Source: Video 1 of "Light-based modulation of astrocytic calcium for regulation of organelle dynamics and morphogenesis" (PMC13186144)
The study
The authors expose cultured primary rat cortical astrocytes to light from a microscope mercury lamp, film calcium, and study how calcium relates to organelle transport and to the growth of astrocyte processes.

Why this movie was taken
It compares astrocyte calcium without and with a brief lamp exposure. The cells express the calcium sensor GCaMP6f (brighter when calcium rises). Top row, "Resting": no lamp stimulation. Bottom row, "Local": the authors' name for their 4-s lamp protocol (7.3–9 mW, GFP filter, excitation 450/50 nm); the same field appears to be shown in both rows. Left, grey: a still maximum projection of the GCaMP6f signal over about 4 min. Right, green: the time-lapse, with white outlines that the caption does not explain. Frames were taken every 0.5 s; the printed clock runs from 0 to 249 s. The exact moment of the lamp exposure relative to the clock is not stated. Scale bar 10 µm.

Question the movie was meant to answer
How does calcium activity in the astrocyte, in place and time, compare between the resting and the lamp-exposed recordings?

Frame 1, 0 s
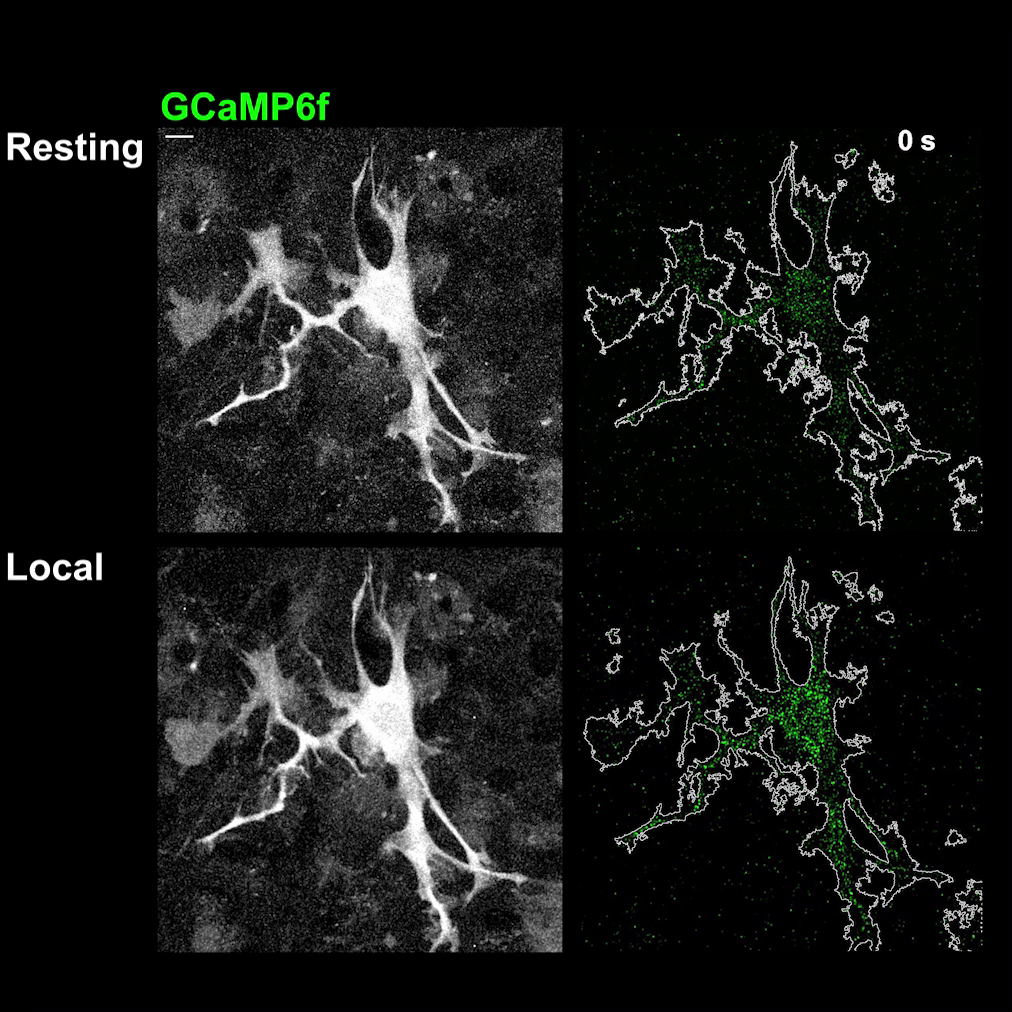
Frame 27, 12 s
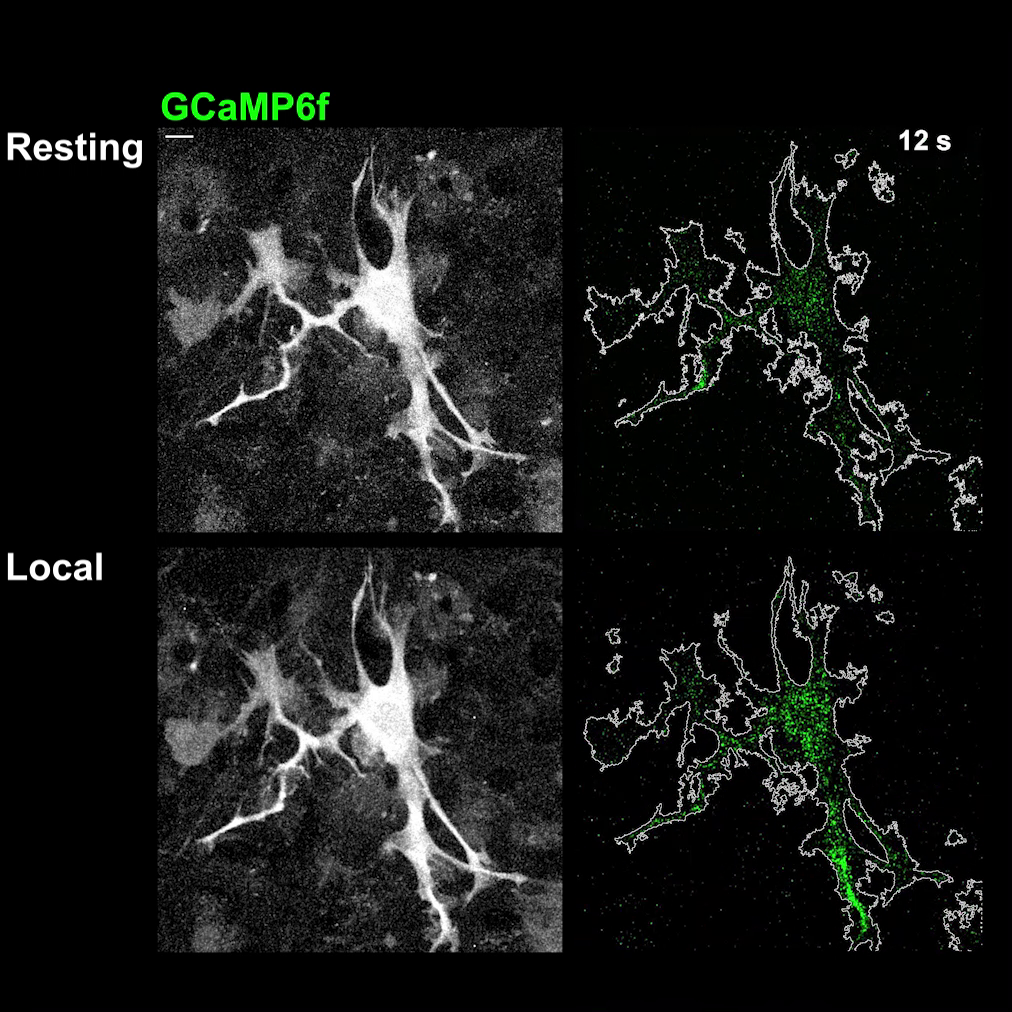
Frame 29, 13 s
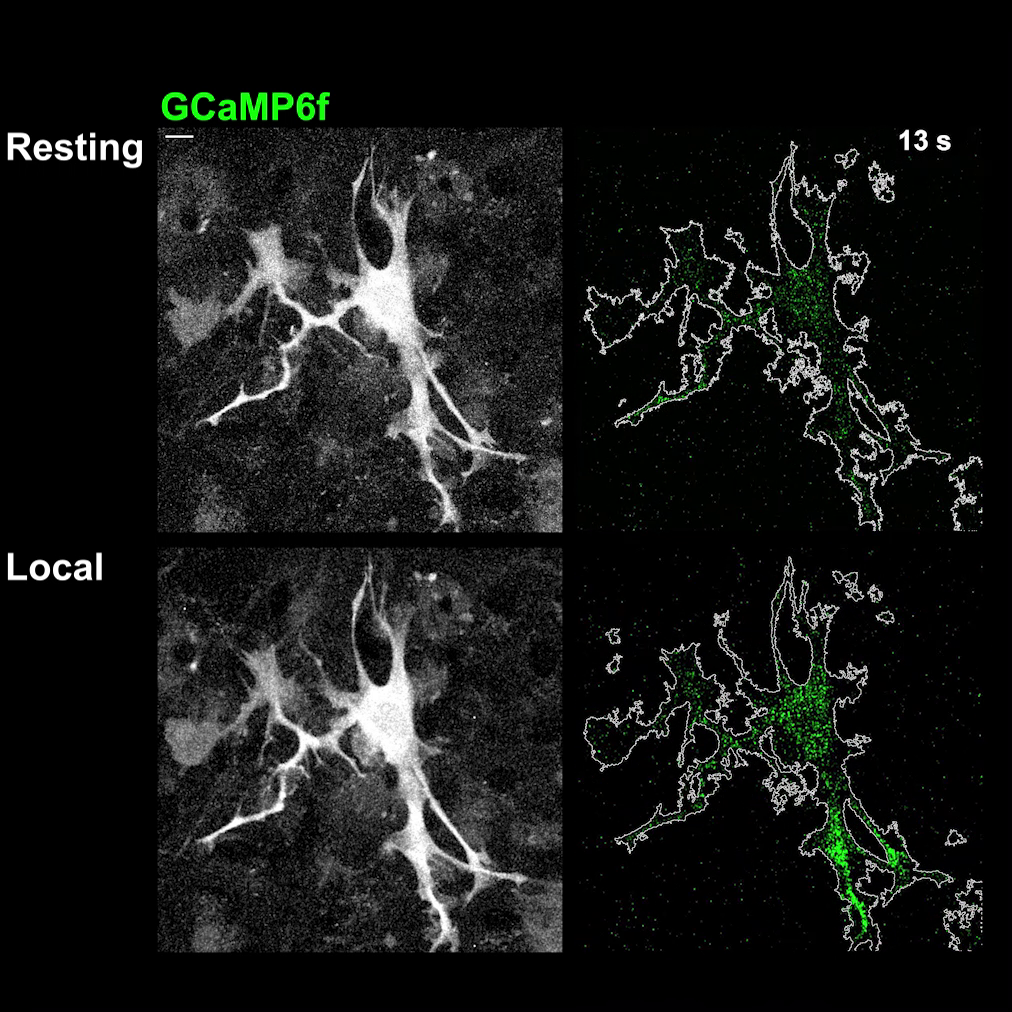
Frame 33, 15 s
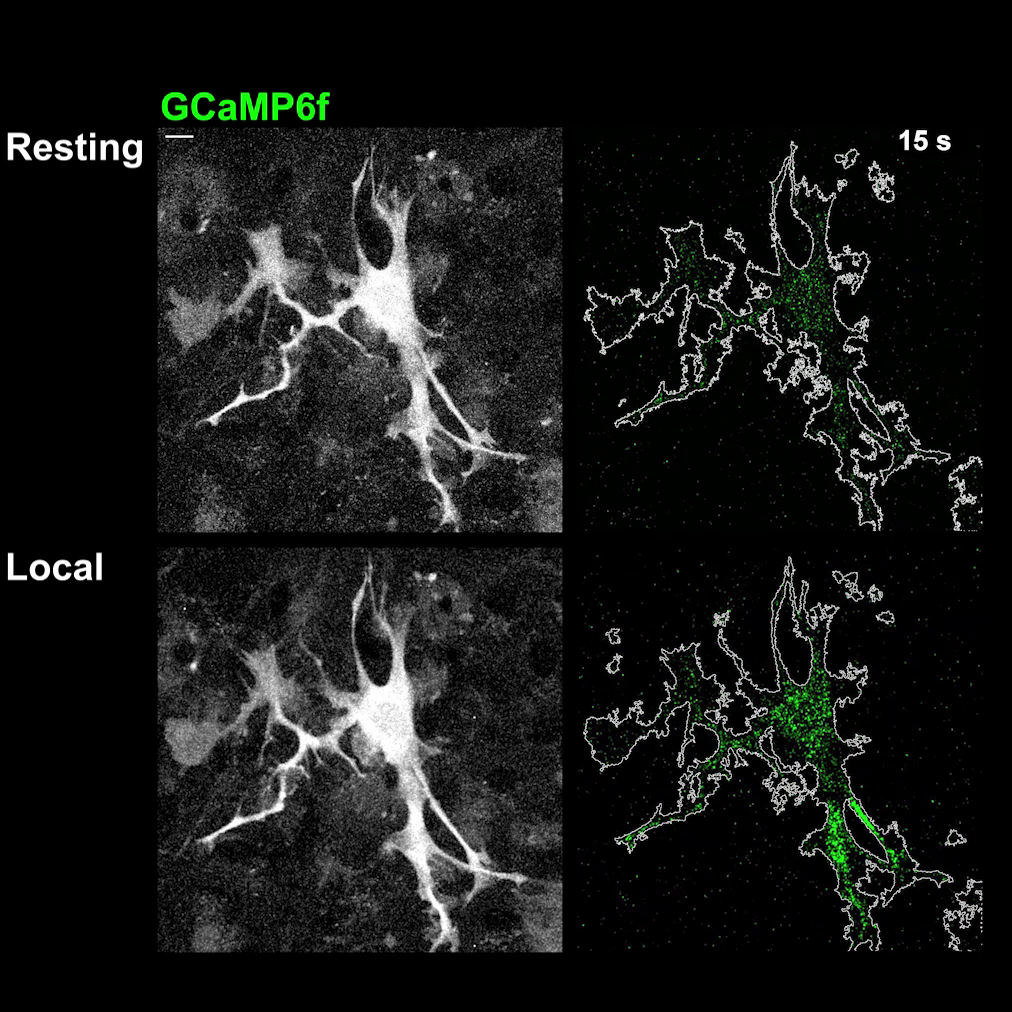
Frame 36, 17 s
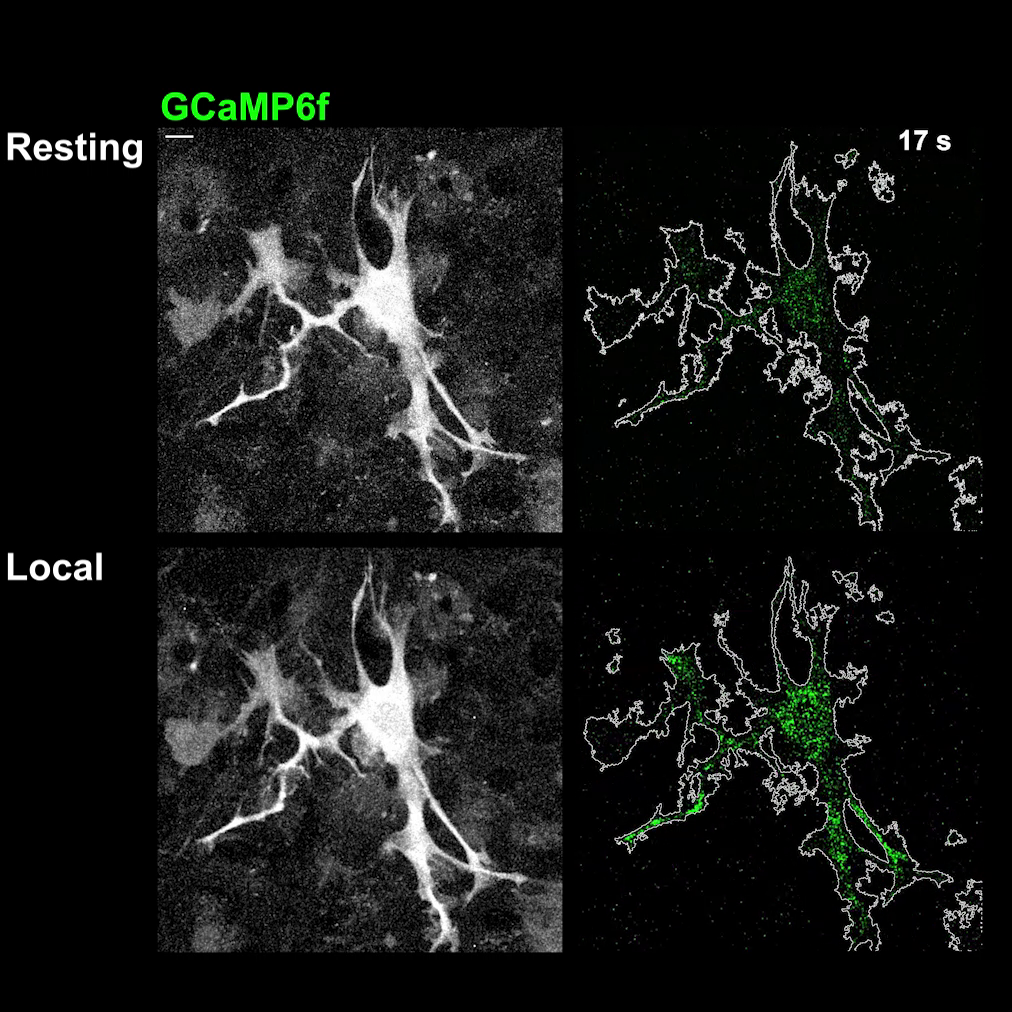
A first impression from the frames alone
Lamp-exposed branch activity is front-loaded, then falls to near the resting rate within about 100 s. Frames: by the single-threshold count in my summary, the lamp-exposed recording has about 39 clear rises in the first 100 s against about 13 at rest. In the last 150 s the counts are about 21 and 16. Early events are also longer and wider, reaching 30-40 µm in the main process, yet most sites are shared with rest. Inference: a short light dose may temporarily raise the firing probability of existing sites, through a decaying factor such as IP3, oxidants or store load, rather than create new sites. The exposure time is unknown and this is one pair of recordings, so the cause is open.

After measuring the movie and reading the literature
Lamp-evoked calcium activity fades in one astrocyte
In one astrocyte recorded with a short blue lamp exposure, most of the extra calcium activity falls in the first 100 seconds and then returns to the resting level, but no other Local record checked shows this, and several unexposed recordings are also busiest at the start.

The tests this claim most needs (lamp time stamp, sham arm, several full-length Local records) cannot be run on these files, and the one comparable Local record does not repeat it. What follows holds for one astrocyte.

In that cell the extra calcium activity does fade. I divided the processes into tiles of about 5 µm and scored rises against each tile's own baseline and noise. With the lamp, events number 29 in the first 100 s and 20 in the last 150 s; at rest 17 and 24. Stricter thresholds sharpen the contrast. In active area and time, 80% of exposed activity lies in the first 100 s, against 40% at rest, which is what a constant rate gives; later activity is no higher than rest. Soma brightness, drift and frame repeats give no simple artefact. The rows have different display scaling, but the decline is within one row.

Several results narrow the claim. Over the whole record, event number is hardly raised (49 against 41, or 36 against 36); the gain is in area and time. Much of it is three large episodes, at about 10, 30 and 64 s, in the lower main process, almost silent at rest. Without that process a smaller excess remains. So this is partly recruitment of a quiet process. The left branch rises again at 150-200 s. Shifting the whole record in time gives an equal or larger imbalance in 9% of shifts.

Elsewhere, the Video 5 control cell under the Local protocol is not early-weighted over 130 s. Video 3's three active Local panels show no steady decline, but last only 90 s; three of five active resting panels across movies are early-weighted without any lamp. Under the stronger Global protocol, waves mostly stop after about 75 s in Video 5 but last to about 180 s in Video 2. After 2-APB or IP3R knockout almost no Local response is seen. In Video 5 every lamp panel starts bright and decays within about 20 s, which hints at exposure just before clock 0; background changes too, and the main movie lacks this mark.

The paper reports four-minute totals, about twofold, mostly from old hotspots. Its Local traces in Fig. 3 show mixed timing, three of seven early-weighted by eye. A reviewer asked for time courses and received stills.

Seen: an early burst and a fall in one record. Untested: that the lamp's timing sets it, and what decays. A transient lamp response is my best reading (about 45%), then chance clustering (30%) and a recording-onset effect (20%). A response fading after a brief stimulus is ordinary.

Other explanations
1. Chance clustering of a few large events (about 30%). For: three episodes in one process carry much of the effect; shift P=0.09; no repeat in Video 5 control Local. Against: the excess remains without that process, and the paired resting record is flat.
2. Recording-onset effect of scan laser or handling, with or without the lamp (about 20%). For: 3 of 5 active resting panels are early-weighted: Video 2 rest 260 of 409 active tile-frames in the first 100 s of 250, Video 3 DMSO rest 54, 17, 5, 8 and 49, 10, 9, 12 per quarter. Against: the main resting row of the same cell is not early-weighted; the authors report no change with doubled laser power (Fig. 1H).
3. Bleaching, focus, drift or display artefact (about 5%). Against: steady soma, drift up to 1.4 px, late events still detected in left and right branches.
4. Store depletion or IP3R inactivation after the large early events: a possible mechanism of the best explanation, not separable from loss of the trigger in these movies.

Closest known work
PMC13186144 (source, opened): nearest. Same cells, light, shared hotspots and IP3R dependence, and single-process Local traces in Fig. 3; what is left as new is only the whole-cell fall to the resting level within one record.
PMC8019746 (opened, passages): brief blue light on astrocytes with an introduced Gq opsin gives a calcium elevation described as transient; needs opsin and retinal, in vivo; no event rate over time seen in the passages.
PMC7721441 (opened, passages; main statement from abstract): oxidant-stimulated TrpML microdomain transients in fly astrocytes; a possible oxidant route, no lamp, different channel.
PMC2324058 (abstract only): femtosecond-laser-initiated calcium waves and oscillations in COS and GH3 cells.
PMC5290324 (abstract only): light changes arteriole calcium in naive mice without exciting astrocytes.
No paper found that measures the decay of lamp-raised astrocyte event rates; search limited to open titles and abstracts.

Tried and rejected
Global-mean traces alone (hide branch events). Group-average event detection for the left branch failed because activity inflated its noise estimate (1 local event found where the trace shows many), so tile counts were used. The first detector on Video 2 Global was blinded by constant activity; the later run still undercounts, so its mean trace is used. Raw early/late counts in Video 3 were rejected once a frozen tail after about 90 s was found. Dating the exposure by an initial fluorescence decay failed in the main movie: absent there, present in Video 5.

